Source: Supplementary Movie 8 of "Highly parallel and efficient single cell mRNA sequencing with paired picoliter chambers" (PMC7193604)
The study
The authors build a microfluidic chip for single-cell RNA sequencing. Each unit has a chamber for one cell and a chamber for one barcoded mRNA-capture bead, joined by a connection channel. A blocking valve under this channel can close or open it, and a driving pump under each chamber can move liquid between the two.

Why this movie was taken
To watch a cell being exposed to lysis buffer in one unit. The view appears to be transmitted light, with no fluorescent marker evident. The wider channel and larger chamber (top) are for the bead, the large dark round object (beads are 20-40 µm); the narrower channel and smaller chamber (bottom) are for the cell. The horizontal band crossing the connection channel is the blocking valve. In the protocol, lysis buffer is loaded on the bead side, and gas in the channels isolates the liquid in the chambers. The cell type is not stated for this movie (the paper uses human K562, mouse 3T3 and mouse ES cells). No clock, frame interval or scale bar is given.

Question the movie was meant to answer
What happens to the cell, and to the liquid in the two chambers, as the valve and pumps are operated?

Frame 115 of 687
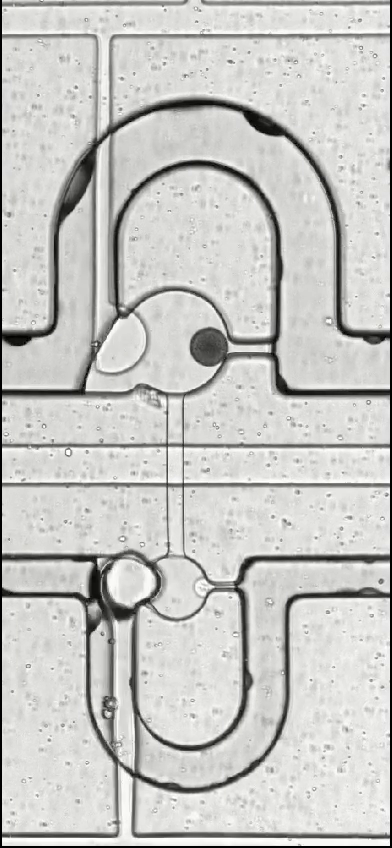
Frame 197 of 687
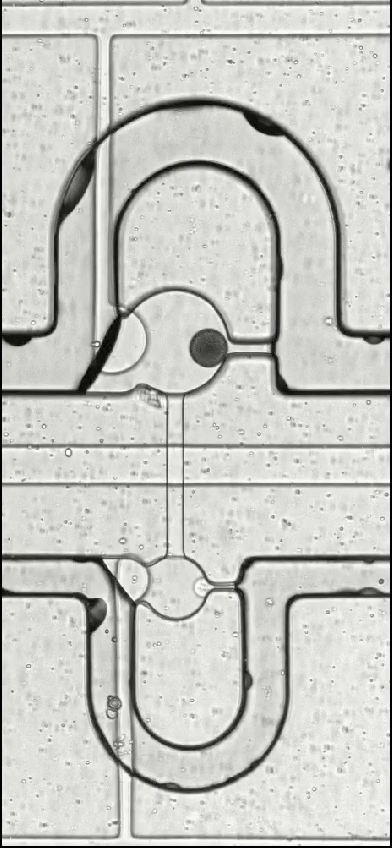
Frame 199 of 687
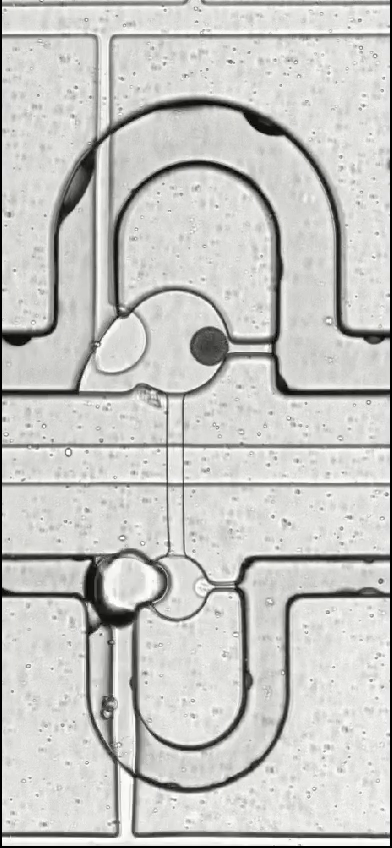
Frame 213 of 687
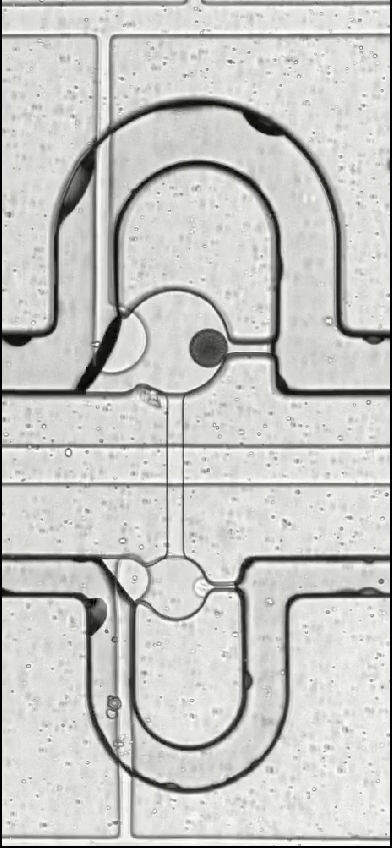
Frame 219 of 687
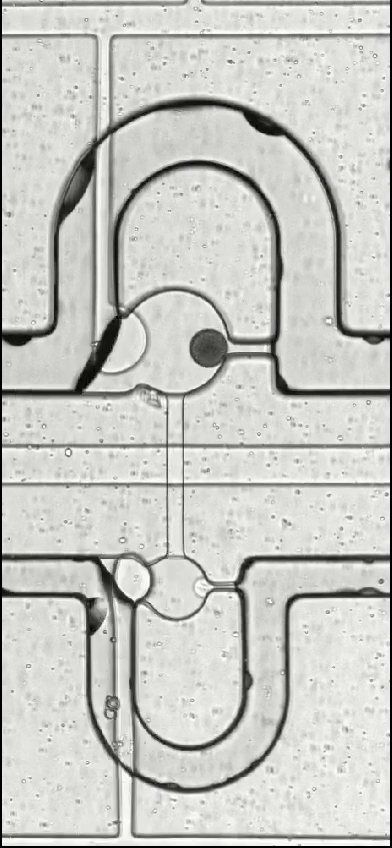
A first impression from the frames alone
The cell tolerates many exchange strokes, then loses half its contrast abruptly while the pumps rest. Seen: the cell keeps its round, refractile outline through every full stroke from frame 115 to about 300. Contrast then falls by about a third by frame 313 and by half by about frame 330, with the pumps at rest. Established: detergents generally need to exceed an effective membrane loading before they permeabilize a plasma membrane. Inference: detergent builds up by repeated exchange and diffuses into the sheltered trap corner, which the path from pump to connection channel largely bypasses. The membrane fails once a threshold is crossed, not when a stroke arrives. Alternatives are early permeabilization that is invisible at first, with contents leaking late, or one effective delivery at the stroke near frame 300.

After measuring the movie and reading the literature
Trapped cell fades abruptly after several detergent strokes
In the one cell filmed, the outline survived four full pump strokes of weak detergent with only mild fading, then lost about a third of its contrast within roughly 15 frames of the fifth, for a cause that this movie cannot settle.

This rests on one cell in one movie. Detergent at the cell, membrane integrity and pumping without detergent were not recorded, so no cause is proven.

The pattern is mostly real. The cell's rim contrast was 0.293 before pumping and 0.259 just before frame 299, a 12% loss over four full strokes and several smaller ones. It then fell to 0.217 by 313 and 0.183 by 321-325, and stayed near there to 337: a 29% loss, or 33-36% on two other measures. 'Half by 330' is too large, and 'keeps its outline' hides the early fading. The step, 0.074 in 16 frames, exceeds anything else between frames 61 and 465, where the next largest is 0.024; a later span, 443-479, lost 0.036. Specks beside the cell did not change, and one unlysed trapped cell in Movie 5 was constant.

The timing needs correction. The fall begins on the recoil at 305-307, when liquid returns from the bead side, and about half is over at the first still frame, 309. It ends at rest but does not start there. Lossy coding leaves an uncertainty of a few frames.

On cause, a cumulative dose is the best fit, at about 50%. One of five full strokes was followed by the step, and it was no larger than the others. Slow filling of a sheltered trap corner fits poorly. In the authors' dye movie the trap mouth lagged the chamber centre only at the start of the first fill (5 of 6 units); on the second fill it was above the centre in 6 of 6 and at 62-73% of its last value, then 76-82% on the third. Fig. 3e agrees that mixing levels off in seconds. Against a firm conclusion, dye still crept up later, no cell is seen there, and strokes may differ. A final delivery, early invisible permeabilisation or mechanical rupture remains open.

The paper says only that cells lyse completely within two minutes, and its Supplementary Fig. 8 shows seven stills of this movie without a delay or step. Such behaviour is known: SDS builds up gradually in mammalian cells before a sudden protein leak, with an apparent threshold, in nine cells (PMC3977816), and HeLa cells in microwells lose calcein sharply 8 s after lysis buffer (PMC3279217). What is left as new is one cell showing a like time course under pulsed exchange, with onset on a recoil. I score it as a modest new case of a known kind.

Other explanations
Probabilities are exclusive and sum with the 50% above to about 100%.
1. One effective delivery by the 299 stroke, about 20%. For: onset on its recoil. Against: ordinary stroke area; Movie 7 gains little between fourth and fifth fills.
2. Early permeabilisation with late loss of contents, about 13%. For: slow 12% fading mostly from frame 153. Against: no measurement here separates it; it needs a dye.
3. Mechanical rupture by the recoil, about 8%. For: timing. Against: four similar earlier strokes gave no step. Needs pumping without detergent, not available.
4. Sheltered trap corner filled by slow diffusion (reader's proposal), about 7%. For: on the first fill (180-189) the trap mouth was below the centre in 5 of 6 units (ratios 0.77-0.94). Against: by 192-195 in the same fill the ratio was 0.92-1.09, and on the second fill the trap was above the centre in 6 of 6 (1.03-1.19). No cell is seen in those traps, and a cell could change the flow.
5. Focus, exposure or coding artefact as the source of the whole drop, about 2%; coding can shift it by some frames.

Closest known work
Nearest: PMC3977816 (opened). CHL cells in 0.01% SDS take surfactant up gradually and then leak protein suddenly, nine cells, apparent threshold. Same: tolerated exposure, then abrupt loss. Differs: SDS, one dose, 15-30 min, direct chemical imaging. Left as new: only that a like time course is seen, in one cell, under pulsed picolitre exchange with Sarkosyl, with the onset on a recoil.
PMC3279217 (opened): HeLa cells in microwells; calcein drops at 8 s and is near zero at 12 s after buffer injection; at least three cells. Same: delay then sharp loss on chip. Differs: flow delivery, fluorescence.
PMC4908161 (opened): trapped mES cell in 0.5% Tween 20, most sudden impedance change in the first 15 min. Same: one trapped cell followed through lysis. Differs: impedance every 5 min, slower.

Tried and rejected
- First contrast measure, on a disk including trap walls: dominated by wall shadows; it showed no clear drop apart from the 95th percentile. Replaced by wall-free measures. My first crop missed the cell.
- Rest versus stroke attribution after 337: inconclusive. Rests 317-337 and 479-519 are flat (-0.004 and +0.039 per 100 frames) and pumped spans fall 0.04-0.06 per 100 frames, but few rests are long and lossy coding can freeze still regions.
- Correction to my first report: it called frames 209-216 the third fill of Movie 7 and gave 36-42 units, and said the trap equalled the centre at every recoil. The traces show it is the second fill, with 34-41 units, and the trap lagged in 5 of 6 units at the start of the first fill.
- Seconds are inferred only, from the 2 min of Supplementary Fig. 8; the file has no clock.

